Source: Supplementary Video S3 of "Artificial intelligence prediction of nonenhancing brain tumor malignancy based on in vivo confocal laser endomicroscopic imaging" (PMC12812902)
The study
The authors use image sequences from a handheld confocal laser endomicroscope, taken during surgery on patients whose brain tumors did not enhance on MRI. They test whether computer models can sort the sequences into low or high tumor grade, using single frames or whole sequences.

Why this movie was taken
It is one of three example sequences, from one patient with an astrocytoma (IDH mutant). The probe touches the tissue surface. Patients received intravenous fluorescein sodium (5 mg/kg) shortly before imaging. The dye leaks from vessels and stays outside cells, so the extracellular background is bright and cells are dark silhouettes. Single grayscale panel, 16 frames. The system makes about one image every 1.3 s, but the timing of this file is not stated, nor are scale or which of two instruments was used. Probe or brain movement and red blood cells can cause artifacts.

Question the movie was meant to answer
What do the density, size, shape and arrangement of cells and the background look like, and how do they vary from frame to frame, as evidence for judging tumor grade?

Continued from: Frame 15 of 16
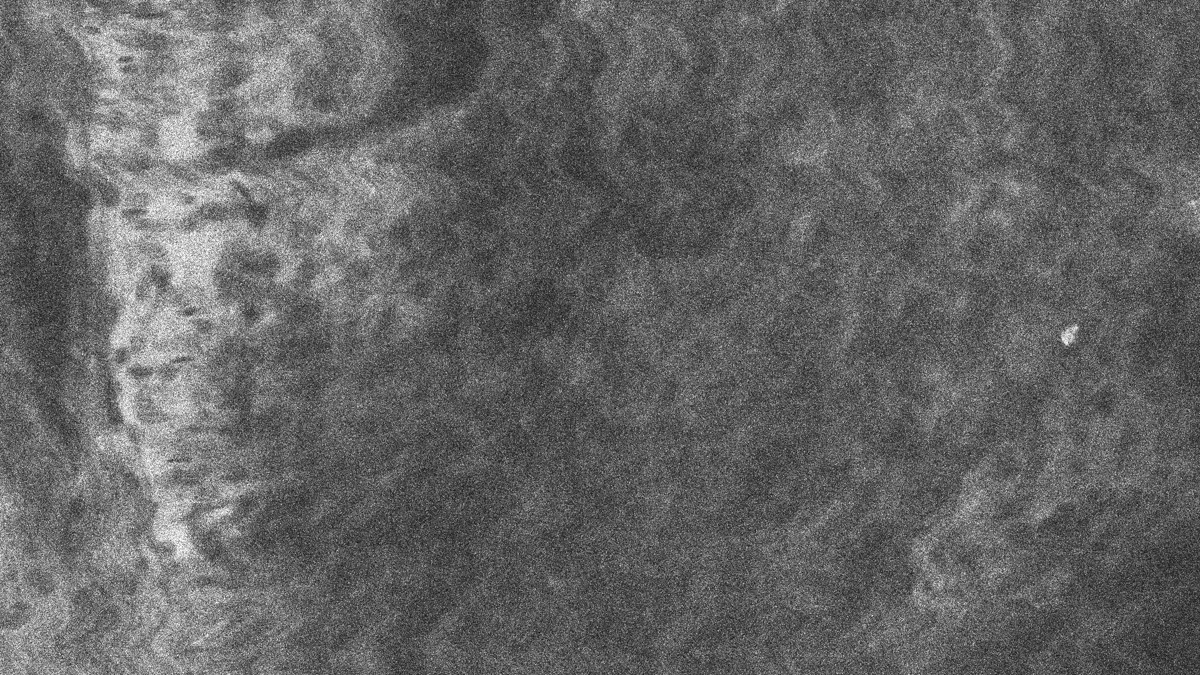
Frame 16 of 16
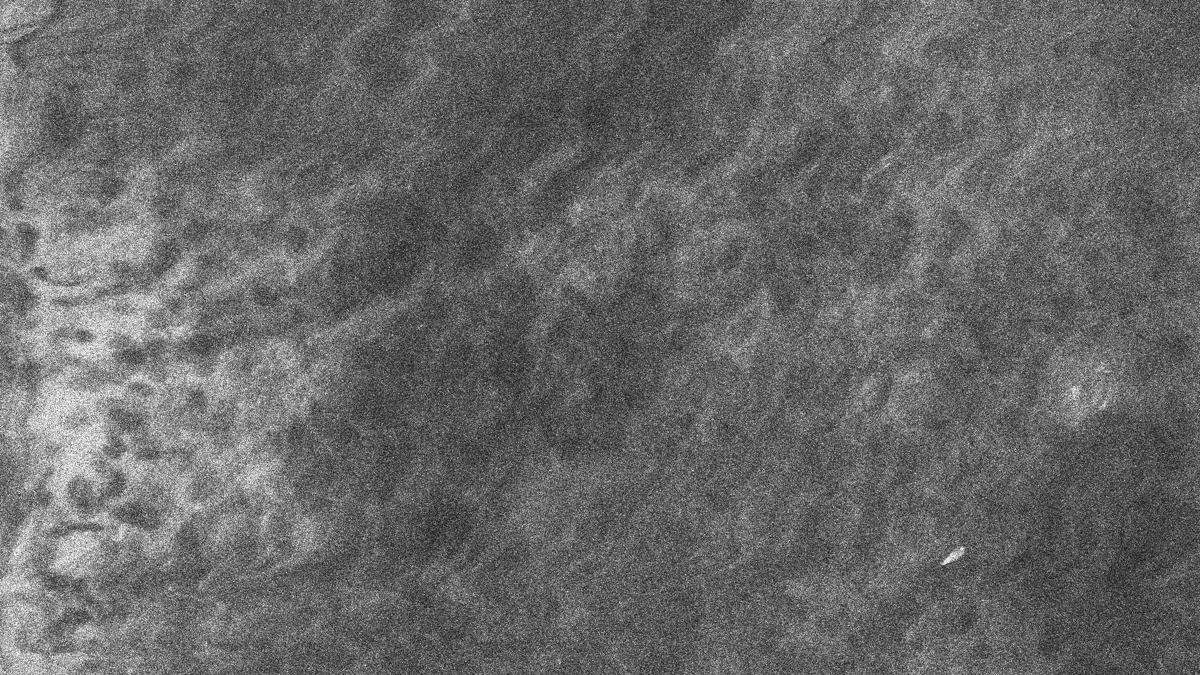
The tissue reverses its sideways slip and now slides down and left under the probe. The compact bright body and the left-hand dye patch move that way together, carrying the sharply bordered dark strip out of view. A pair of bright specks with a diffuse halo comes back fully into view at right; it lay at the edge one frame earlier and near the top right the frame before that, so it is not fresh leakage but a structure carried by the tissue. The bright body is drawn out obliquely, so its changing shape probably reflects motion.

Dye-filled interstitium at left surrounds many small, rounded to oval profiles, about as rounded as a frame earlier and clearly less flattened than in the frame before that. They are probably tumor and glial cell bodies, with red cells possibly among them. The slanting dark band arrives where the tissue's motion should have carried it, keeping its slant but now including a loose row of dark ovals at its left end. Those could be red cells in a vessel or cells along a crease.

The sequence ends with repeated hints of patchy, raised cellularity, but hazy regions, motion and possible red cells leave grade unresolved.

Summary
In this diffuse glioma, tumor cells infiltrate among glia and neuronal processes. Fluorescein that has escaped the vessels fills the interstitium, and living glioma cells largely exclude it and appear as dark silhouettes (PMC12066426). The file gives no timing; if each frame is one scan, it spans about 20 s, too short for growth or migration.

Frame 1 shows clustered dark profiles, which shear blurs in frames 2–4, apart from a brief view at upper right in frame 3. Dye pools can be followed from frame 4 through the loss of contrast in frame 5 to frame 9, showing soft tissue slipping under the probe. Frame 9 gives a clear view of crowded cells, which is lost by frame 10. The interstitial mesh returns in frames 12–13. In frames 14–16 the tissue slides mainly downward, and many probable cell bodies appear along the left side.

Most changes reflect movement, contact or depth, not cell behavior. Overall displayed brightness stays nearly constant while contrast varies, so dye brightness should not be compared between frames.

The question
The movie answers partly. Frames 1, 3, 9, 12–14 and 16 show small, rounded to elongated, irregularly spaced profiles, locally crowded within a dye-filled background. Size appears to vary, especially at left in frames 13–16, but flattening in frame 14 and rounder shapes in frame 16 show that shape is unreliable. No consistent architecture emerges. Frames 2, 4 and 10 yield few outlines, and the dim centre stays hard to read even in later frames.

The scale is not stated, but the widescreen format fits the second-generation instrument. If the field is its usual 475 µm wide (PMC6616132), typical clear profiles measure roughly 5–10 µm, which overlaps red cells. Earlier work with nuclear staining found that many small contours in fluorescein images were red cells, and that defocus can enlarge them (PMC6616132). Cellularity is therefore probably raised in patches, but density cannot be measured securely. Established grading of these astrocytomas rests on mitoses, necrosis, microvascular proliferation and CDKN2A/B loss (PMC11790679), none of which the movie shows, so grade remains unresolved. The frame-to-frame variation argues against grading from any single frame.

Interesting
First, dye-rich and dim zones travel with the tissue (frames 6–8, 12–16). Barrier leakage or interstitial space may vary locally, although a blood film could also mask dye. Confidence is low to moderate. Rinsing the surface and re-imaging, then staining matched biopsies for albumin, CD31 and claudin-5, would test this.

Second, the compact bright body (frames 13–16) and haloed specks (frame 14, at the edge in 15, and 16) recur as the tissue moves, so they are probably real structures. They could be damaged cells admitting dye, vessel fragments, autofluorescent lipofuscin or debris. Confidence in any identity is low. Pre-dye imaging, spectral measurement and viability staining of fresh biopsies could separate these.

Third, two dark bands keep their slant while moving with the tissue: one at right (frames 12–14) and one at upper left (frames 14–16). In the companion oligodendroglioma sequence, vessels have bright, dye-filled lumens streaked by dark red cells. If these bands are vessels, their darkness would suggest packed red cells or poor perfusion; a crease or process bundle remains possible. Confidence is low. Depth stacks, imaging during a second dye injection, and CD31 with neurofilament staining would help.

